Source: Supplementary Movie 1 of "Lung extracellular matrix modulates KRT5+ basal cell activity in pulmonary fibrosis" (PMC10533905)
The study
The authors use human lung tissue, primary cells and fibroblast-derived matrices to study how KRT5+ airway basal cells interact with the extracellular matrix in idiopathic pulmonary fibrosis (IPF).

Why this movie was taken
It belongs to a 2D migration assay. Primary human KRT5+ basal cells, grown from bronchial brushings, were seeded sparsely on plastic wells coated with one purified matrix protein (50 µg/ml) and imaged after 30 min to adhere. Left panel: collagen I, a fibrillar collagen. Right panel: versican, a large proteoglycan. Images are unstained transmitted light, 4x objective, one every 15 min. Coloured crosses and lines are software overlays (Nikon NIS-Elements) marking tracked cells and their paths; colours are not a stain. The legend says 12 h of tracking; wells were imaged for 48 h and the file has about 192 frames, so the span shown is unsure. No clock or scale bar is known. Whether the donor was healthy or had IPF is not stated.

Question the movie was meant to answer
How do individual basal cells move on each coating, and do their paths differ between the two?

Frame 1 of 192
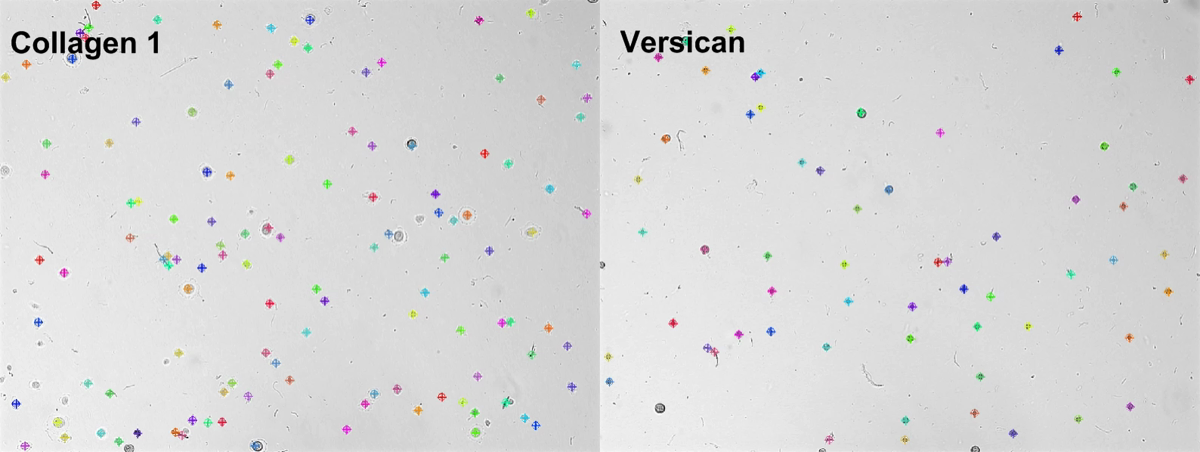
Airway basal cells are the KRT5+ stem cells that anchor the airway epithelium to its basement membrane; after injury they flatten, crawl over the exposed matrix and rebuild the epithelium. In IPF, KRT5+ cells also appear in the scarred distal lung, where they meet matrix made by fibroblasts. To crawl, a cell pushes out an actin-driven lamellipodium, grips the matrix through integrins and pulls its rear forward with myosin. The two coatings should test that grip differently. Collagen I is a direct ligand for integrins such as α2β1, which respiratory epithelial cells are known to carry (PMC6024194). Versican, with its bulky, negatively charged chondroitin sulphate chains, weakens adhesion in many other cell types, although some of its domains can support it.

At this point the cells have only just settled and show no migration: each cross sits on a starting position with no path behind it. Where the crosses leave cells visible, most are small, round and refractile, without clear lamellipodia, so they have probably attached but barely spread. Most stand alone, so early movement should mainly reflect cell–matrix contact rather than pulling by neighbours. About twice as many positions are marked on collagen I as on versican, but in both panels some crosses cover nothing, or only a speck too small to be a cell, so marker numbers cannot be read as attached cells.

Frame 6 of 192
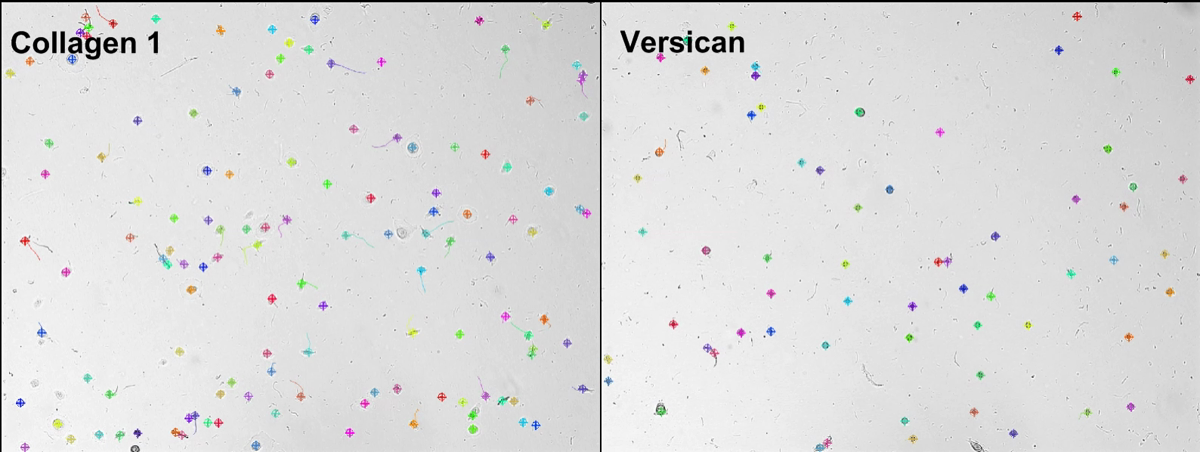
Within about 75 minutes, a subset of basal cells on collagen I has begun to crawl: about a quarter of the marked positions have shifted by more than a rounded cell's diameter, against one of nearly sixty on versican. Short paths appear on collagen by the third frame and lengthen steadily, curving or running straight in different directions. That scatter argues against fluid drift or a shared gradient and suggests that each cell sets its own front. Many neighbours on collagen barely move, so the cells probably engage the matrix and polarise at different times.

The moving cells have probably gained enough integrin grip on collagen to turn actin protrusion into traction, though neither adhesions nor actin can be seen here. On versican, nearly all markers only jitter in place, and cells visible around them remain rounded. The exception, near the left edge, glides smoothly while still round, without spreading or a visible front, which looks more like a loosely held cell sliding than like crawling. Weak adhesion would explain both, but so would slower spreading, so it is too early to call these cells immobile. A newly marked round cell on versican was already there, so its marker reflects the start of tracking, not an arrival.

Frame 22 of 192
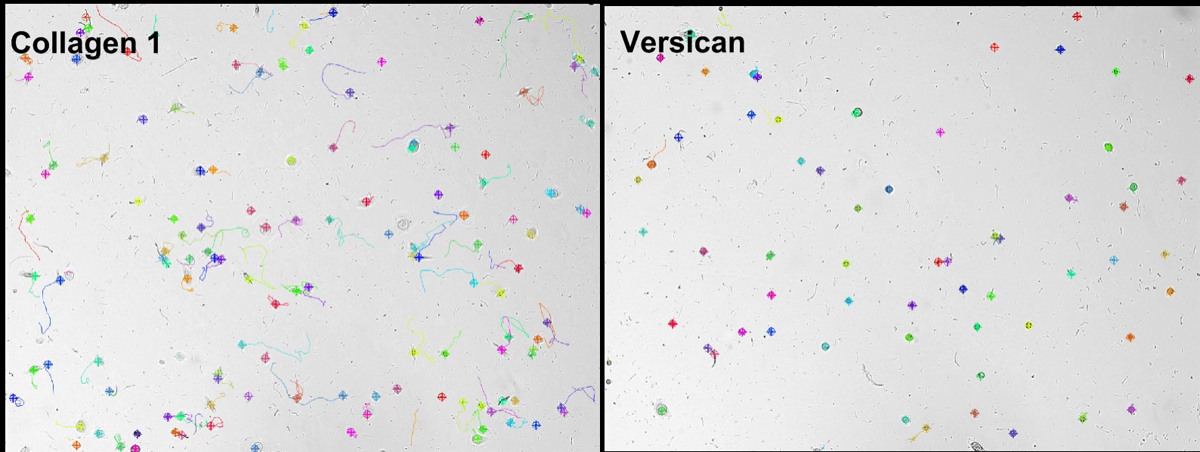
Over these four hours, more basal cells on collagen I become motile, and they move as independent wanderers. About half of the tracks that last the interval end more than a cell diameter from where they began. Some set off only now after sitting still for hours, which supports the idea that cells polarise at different times. Others run fairly straight, then curve, loop or double back: one near the left edge first moves one way, turns sharply and then travels back well past its start. This resembles a persistent random walk, in which a lamellipodium holds its direction for a while before a new front takes over, probably through shifting Rac and Rho activity. Many neighbours still do not move, so collagen permits migration without triggering it in every cell. Some paths end and restart under a new marker, so they understate how far cells travel.

On versican, most cells remain in place and rounded, but about three make short excursions. Two of these slide while still round, one stopping after a further hour and a half; only the third, at the bottom, elongates before it moves. Toward the upper left, two separate round cells come into contact near the end and begin to shift around each other, and nearer the centre-right two touching cells already revolve about one spot. Movement there so far is mostly loose sliding or partner circling, which suggests poor traction rather than a brief delay in spreading.

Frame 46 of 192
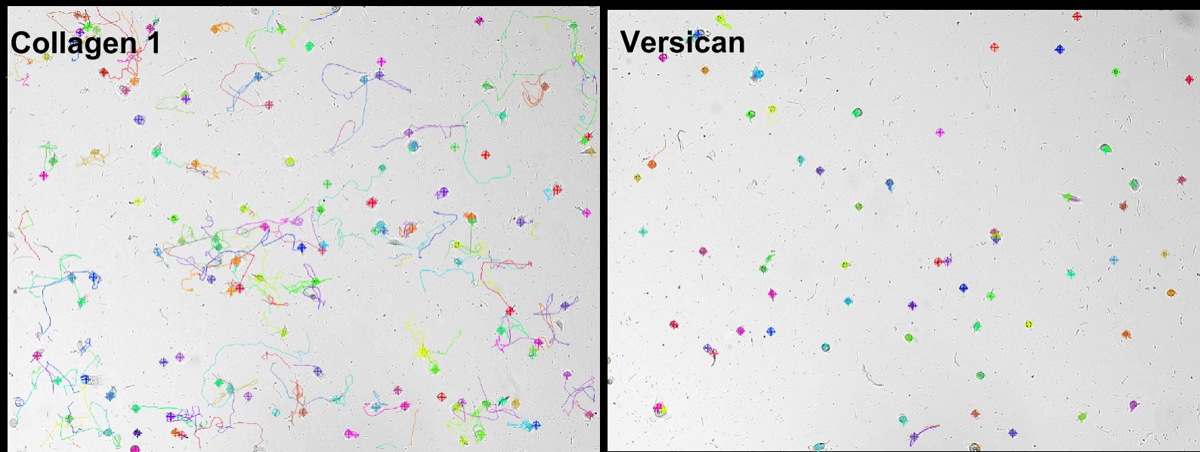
Over these six hours, basal cells on collagen I keep crawling and turning, so their motility is sustained rather than a brief burst after attachment. Near the left edge, one cell runs inward, bends sharply and then lingers and curls back, while its neighbour moves away, reverses and sets off in another direction. A third cell enters the field and crosses the ground they covered. With no shared heading, these paths still fit persistent random walks. Where markers leave them visible, several migrating cells are now flattened and wedge- or fan-shaped, consistent with broad lamellipodia and firm traction. Some neighbours remain nearly still.

On versican, most cells still hold position. The cell near the bottom that had started to move now shuttles: it runs a few cell lengths, reverses and retraces the same narrow line several times, elongating as it goes. Another at mid-right lengthens and shifts slightly. At least some cells there are therefore alive and able to polarise, so low viability cannot explain the whole difference. Keeping to one line suggests that this cell re-uses its own ground, probably a strip of adhesive material it secreted or a patch of less densely coated plastic. Limited grip remains likely for the others.

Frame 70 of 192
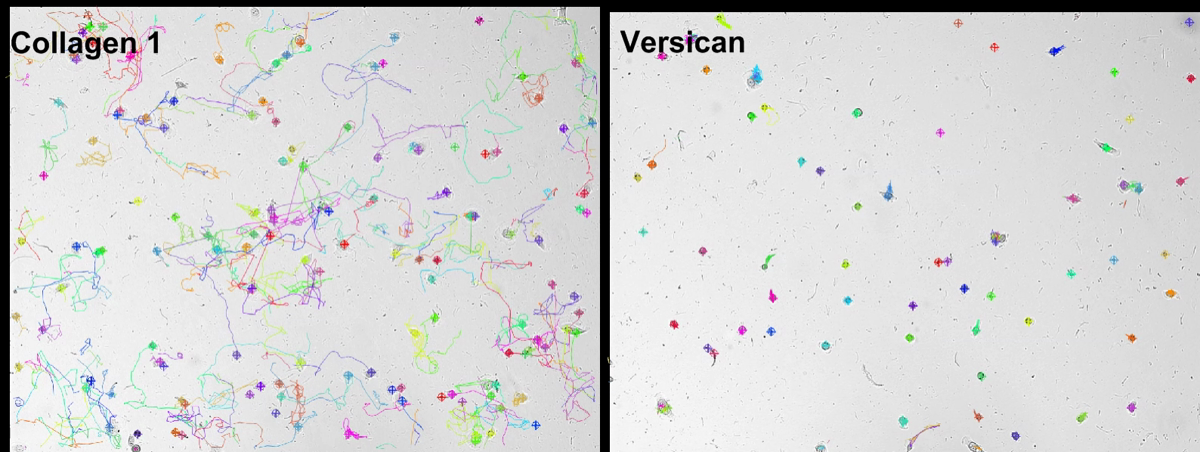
Basal cells on collagen I are still migrating through these six hours, with no general slowing, so the substrate keeps supporting cycles of protrusion, grip and release. One cell leaves the crowded centre and holds a fairly straight heading for hours, while another, near the left edge, dips, turns back and crosses its neighbours' old paths. That neighbour runs a short way and then lingers. Such different persistence on one coating probably reflects how long each cell's lamellipodium stays dominant. Another cell brushes past a small, still marked body, moves off within about an hour and comes back roughly two hours later, so the encounter shows no sign of lasting adhesion. The long straight lines newly drawn through the central cluster are probably tracking jumps, not fast runs.

On versican, contact has a different outcome. Toward the right, a small cell that had wavered beside a larger one disappears from its own spot just as an extra body appears against its neighbour. It has most likely joined it, and the cells then churn round each other for the next two hours without leaving. A few others lengthen or make short, tight movements around one spot, but few travel far. These cells probably gain enough grip to protrude but not to sustain forward movement, so a neighbour within reach may be enough to hold them.

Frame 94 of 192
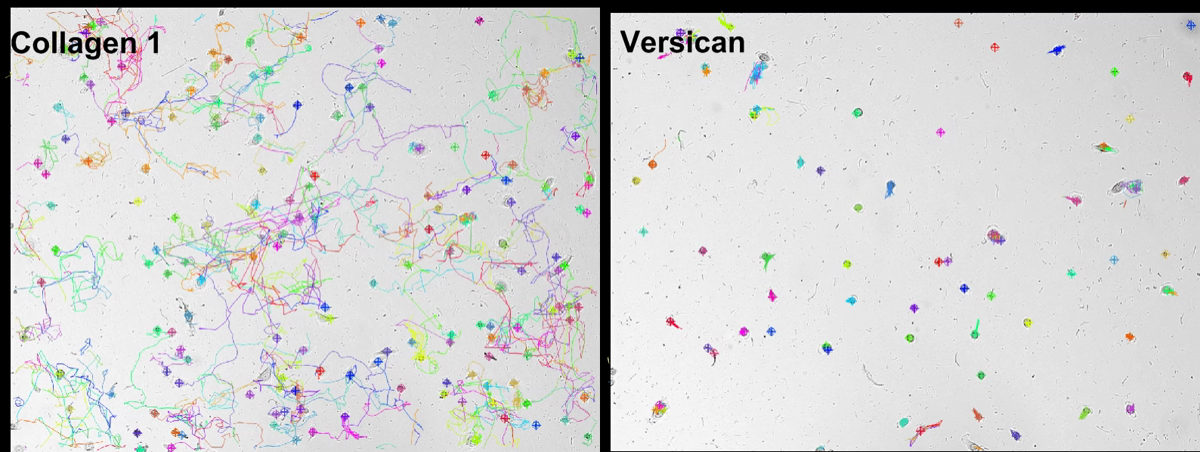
Roughly halfway through the file, basal cells on collagen I still crawl, and now some also divide. Above the central cluster, two cells stop, round up with a dark rim for about half an hour and split into two within the next frame. In each case the sisters flatten again and within about two hours have crawled apart, so on collagen a division adds new wanderers rather than a cluster. Other close pairs of markers come from cells passing one another, so marker counts still cannot measure proliferation.

Migration otherwise continues as before. Left of the central cluster, one cell makes a short run inward, then retraces its path and continues past its start, as if a new front formed where the rear had been. Another finishes a long, gently curved run, turns back and lingers. A third emerges from the cluster, spreads broadly and then draws out into a longer shape, consistent with protrusion outpacing rear release.

On versican, more cells have become elongated or spread, and the group that came together toward the right now holds about three cells that keep changing places. They mostly shuttle or wriggle within a small area, while many neighbours have not moved. This strengthens the view that some cells can protrude there, but rarely turn it into lasting travel.

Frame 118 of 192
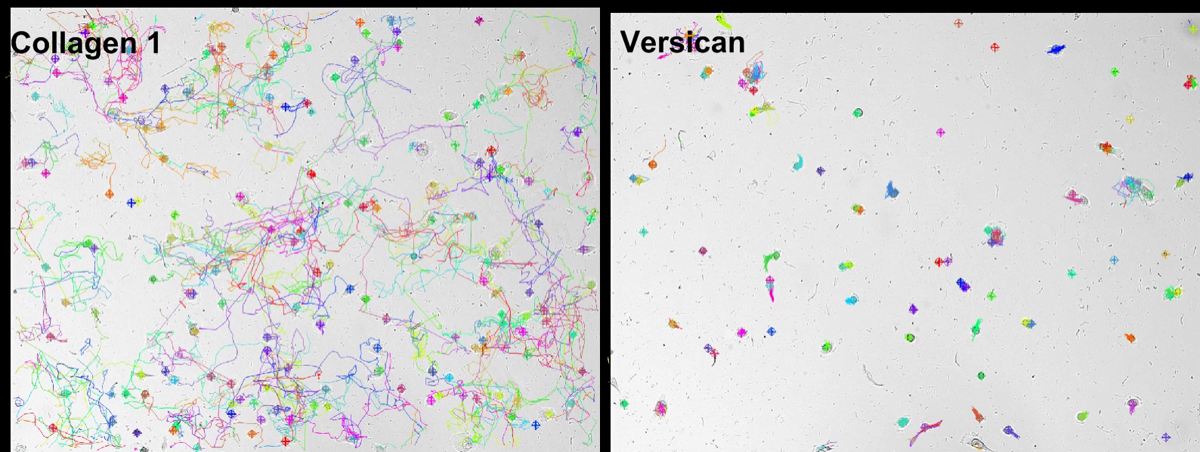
Basal cells on versican now divide, and their daughters stay together. Toward the right, a cell that had lain stretched for hours shortens, rounds up with a dark rim for about half an hour and splits in two; nearer the right edge, another that had jittered alone rounds up and splits about an hour later. In both places the sisters then move around each other beside the spot where their mother stood. Versican therefore does not block the cell cycle, and a cell that shortens there may be entering mitosis rather than losing its grip. Two close neighbours left of centre lengthen and shuttle, and the group toward the right still churns within its own small area. Many other markers have not moved.

On collagen I, cells keep migrating, but one leaves the crawling state. Left of centre, an elongated cell draws in its ends within about two hours, leaving a small fragment where its tip had been, becomes round and dark-edged, and then stays in place for roughly four hours. That is far longer than the mitotic rounding seen in either well, and no daughters are apparent, so death or lost adhesion seems more likely than division. Its neighbours keep moving: one runs away from the cluster for about three hours and then turns aside, while another retreats, advances in an arc and turns again. The rounding is therefore a change in that cell, not failure of the coating.

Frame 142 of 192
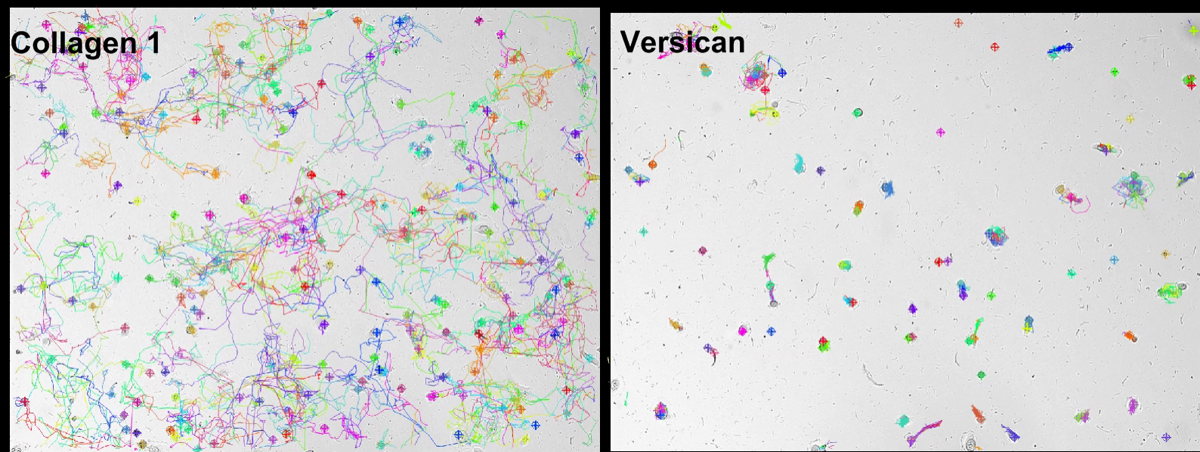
Basal cells on collagen I still rebuild their polarity while moving, so this coating supports crawling and turning about 35 hours into the nominal timeline. Just above and right of the central cluster, one cell advances for about two hours, hooks round and heads back almost parallel to its outward path. A curved turn suggests that its lamellipodium was steered sideways, rather than replaced by a new front at the rear. Nearby, a broadly spread cell barely leaves its place. Spreading and grip alone therefore do not ensure travel; a cell also needs one dominant front and a rear that releases.

On versican, the newly divided sister pairs become the most active cells, yet they do not disperse. Near the right edge, two sisters revolve around a shared centre on opposite sides of it. To their upper left, one member of the other pair swings out in a wide arc, passes below its sister and returns within about an hour and a half. Each cell clearly has a working front, but the pair's net movement is close to zero. Sustained rotation of small groups is known in other epithelial cells, even on unpatterned plastic (PMC9943890), and probably reflects cell–cell contacts that turn forward crawling into circling; a patch of self-secreted matrix could also hold them. Many other markers have not moved.

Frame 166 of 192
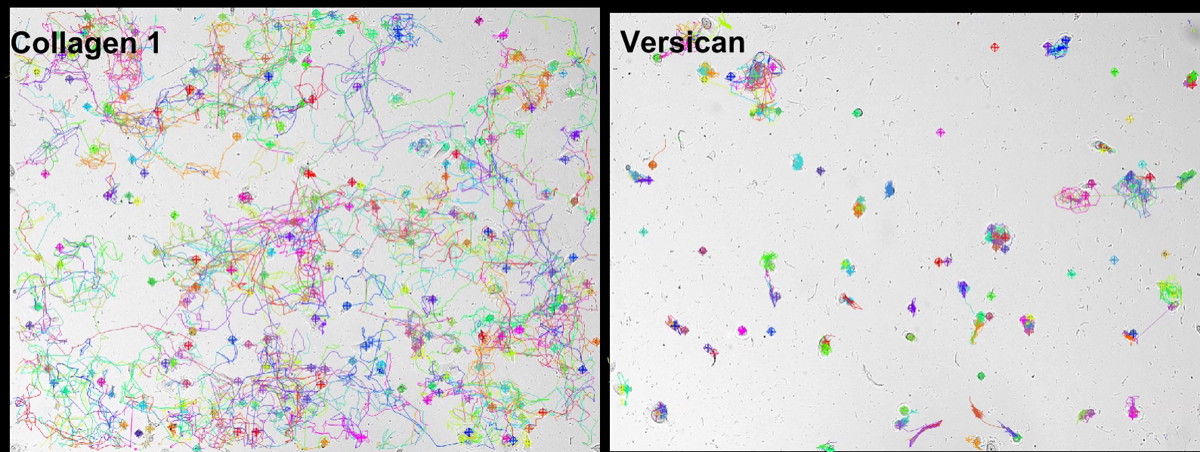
Basal cells on collagen I still crawl, turn and cross old ground about 41 hours into the nominal timeline, with no clear sign that motility is running out. In the lower right part of the field, one cell makes a tight loop and returns almost to where it began, while a broadly spread cell and several marked neighbours hardly shift. Motility therefore still differs from cell to cell on the same coating.

On versican, active cells work harder within small territories. Toward the right, a sister pair widens its compact track into rings over about three hours, each turn taking roughly an hour and a half, and the pair near the right edge does the same. The group near the top left, which began as two neighbours, also enlarges its tangle. Repeated circling needs working fronts and some traction, so poor grip alone no longer explains these cells; probably contact with a partner keeps them local, perhaps helped by self-deposited matrix. The two long straight lines toward the right edge are probably tracking jumps. Many other markers remain still, but a good part of them cover no visible cell body, so they overstate how many cells are immobile.

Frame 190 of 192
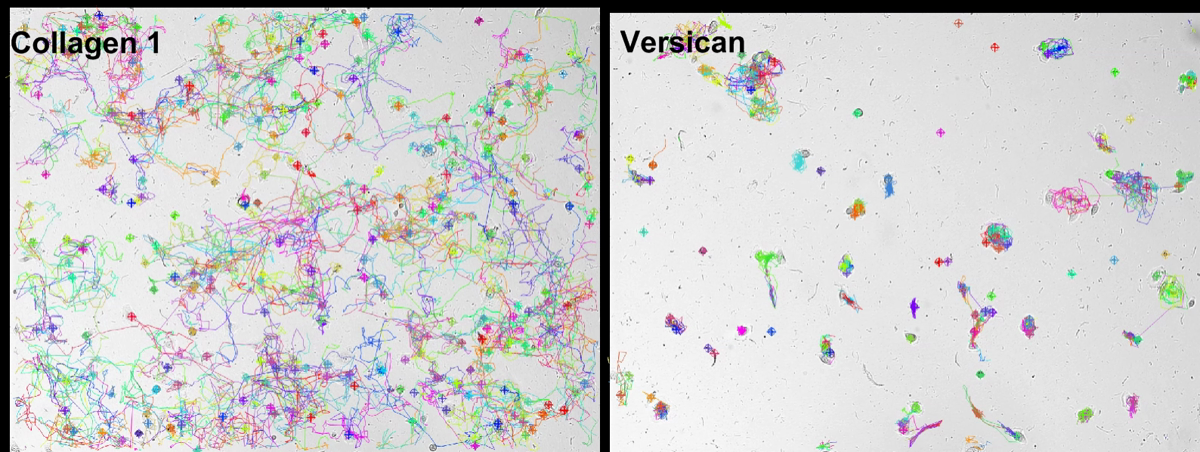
Basal cells on collagen I still migrate about 47 hours into the nominal timeline. One near the field's right edge keeps a nearly constant heading for six hours, slowing toward the end, so a cell can still sustain a dominant front this late. A broadly spread cell nearby barely shifts throughout. By now wandering paths overlap across much of the field, although the larger number of tracked cells there adds to the coverage.

On versican, travel remains the exception, though a less rare one: leaving out the marked specks, nearly a fifth of tracks followed for three hours end more than a cell diameter away, against about half on collagen. Near the left edge, one cell seen a few cell diameters outside a small group heads back to it over about an hour and a half and then mixes with the others. Toward the upper right, a well-spread cell shifts around its neighbour, and the nearby rings barely extend. So versican does not abolish motility; it mainly limits how often movement becomes dispersal, probably by weakening grip and, in active groups, leaving contacts or self-laid matrix to hold cells locally. Markers that never moved include specks without a cell, and could include dead cells or ended tracks.

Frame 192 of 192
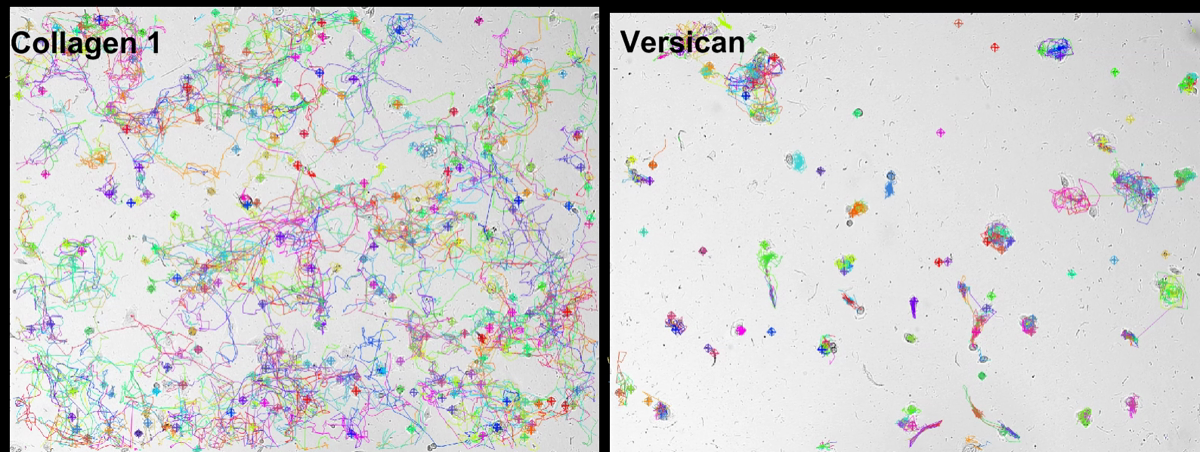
Basal cells on both coatings stay in the same migratory states through this last half hour, with no new burst of movement or general arrest. On collagen I, the cell near the right edge that had kept a steady heading now barely advances, so its run has stalled, while a cell to its left still shifts slightly. On versican, the active cells move within their existing territories, and a few rounded cells show at the edges of their tangles. Half an hour is too short to tell whether they are pausing, dividing or detaching. Some markers vanish while a cell body remains, so these are ended tracks rather than lost cells.

Over the whole movie, paths on collagen more often become dispersal, whereas versican cells mostly stay still or circle locally. Weaker integrin traction on versican is a plausible cause. Without an uncoated control here, the movie cannot show whether collagen promotes migration or versican restrains it.

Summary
KRT5+ basal cells crawl by pushing out a lamellipodium, gripping the matrix through integrins and releasing the rear. Collagen I supported repeated cycles of this; versican rarely let them become travel. Times are nominal, at 15 min per frame; mitotic rounding of two to three frames fits that rate. At frame 1 the cells had settled but barely spread. By about 75 min some on collagen were crawling, and more joined over the next four hours, which suggests that they polarised at different times. They ran, turned and reversed without a shared heading, like persistent random walkers, and were still moving at about 47 h, while some neighbours hardly shifted. Some divided from about 20 h, and the sisters whose divisions could be followed crawled apart.

On versican, most cells stayed in place for the first five hours, and two that moved slid while still round. One cell shuttled along a single line by 11 h (frame 46), and more stretched or churned by 23 h (frame 94). Others met a neighbour (frames 22 and 62) or divided (frames 110 and 115), and these partners then circled each other in compact territories through 41 h (frame 166). Weak traction probably explains the early stillness; contact between partners, perhaps with self-laid matrix, probably explains the later confinement.

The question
Individual basal cells on collagen I wander widely, with changing headings and uneven persistence, whereas those on versican mostly stay still, shuttle or circle a partner. Over three-hour stretches, about 40 to 55% of collagen tracks end more than a cell diameter away, against about 3% on versican in the first day and nearly a fifth at the end, leaving out marked specks. The contrast begins by frame 6 and persists through frame 192. The movie therefore answers the descriptive question clearly for these two fields, but the cause only partly. More positions were tracked on collagen, broken tracks and jumps distort path lengths, and at least nine of fifteen versican markers that never moved cover no visible cell. One field per coating, with no uncoated control, cannot separate promotion by collagen from restraint by versican.

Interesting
First, basal cells on versican become more active over time (frames 46 to 166). They may slowly condition the surface with their own matrix, such as laminin-332, or degrade versican. In keratinocytes, however, cell-deposited laminin-332 gives tight adhesion and suppresses migration (PMC3341393), so such a deposit could also hold cells in place. The change is clear; the cause is a guess. Staining for laminin-332 and versican beneath tracked cells, and knocking down LAMA3, would test it.

Second, sisters behave differently on the two coatings. Two divisions on collagen (frames 80 and 88) ended in sisters crawling apart; two on versican (frames 110 and 115) ended in sisters revolving round each other for many hours. Some rounded tangles are thus small clones, while others began when neighbours met. Weak grip on the coating may let cell–cell adhesion win. I am sure of these cases, not of the cause or how general it is. E-cadherin blockade with membrane-labelled lineage tracking would test it.

Third, motile and nearly still cells coexist on collagen, including broadly spread ones that hardly travel. Differences in integrin levels, cell-cycle stage or differentiation could explain this. The variation is clear where a cell body is visible, its source unknown. Live cell-cycle reporters, followed by KRT5, p63 and integrin staining of tracked cells, would test it.

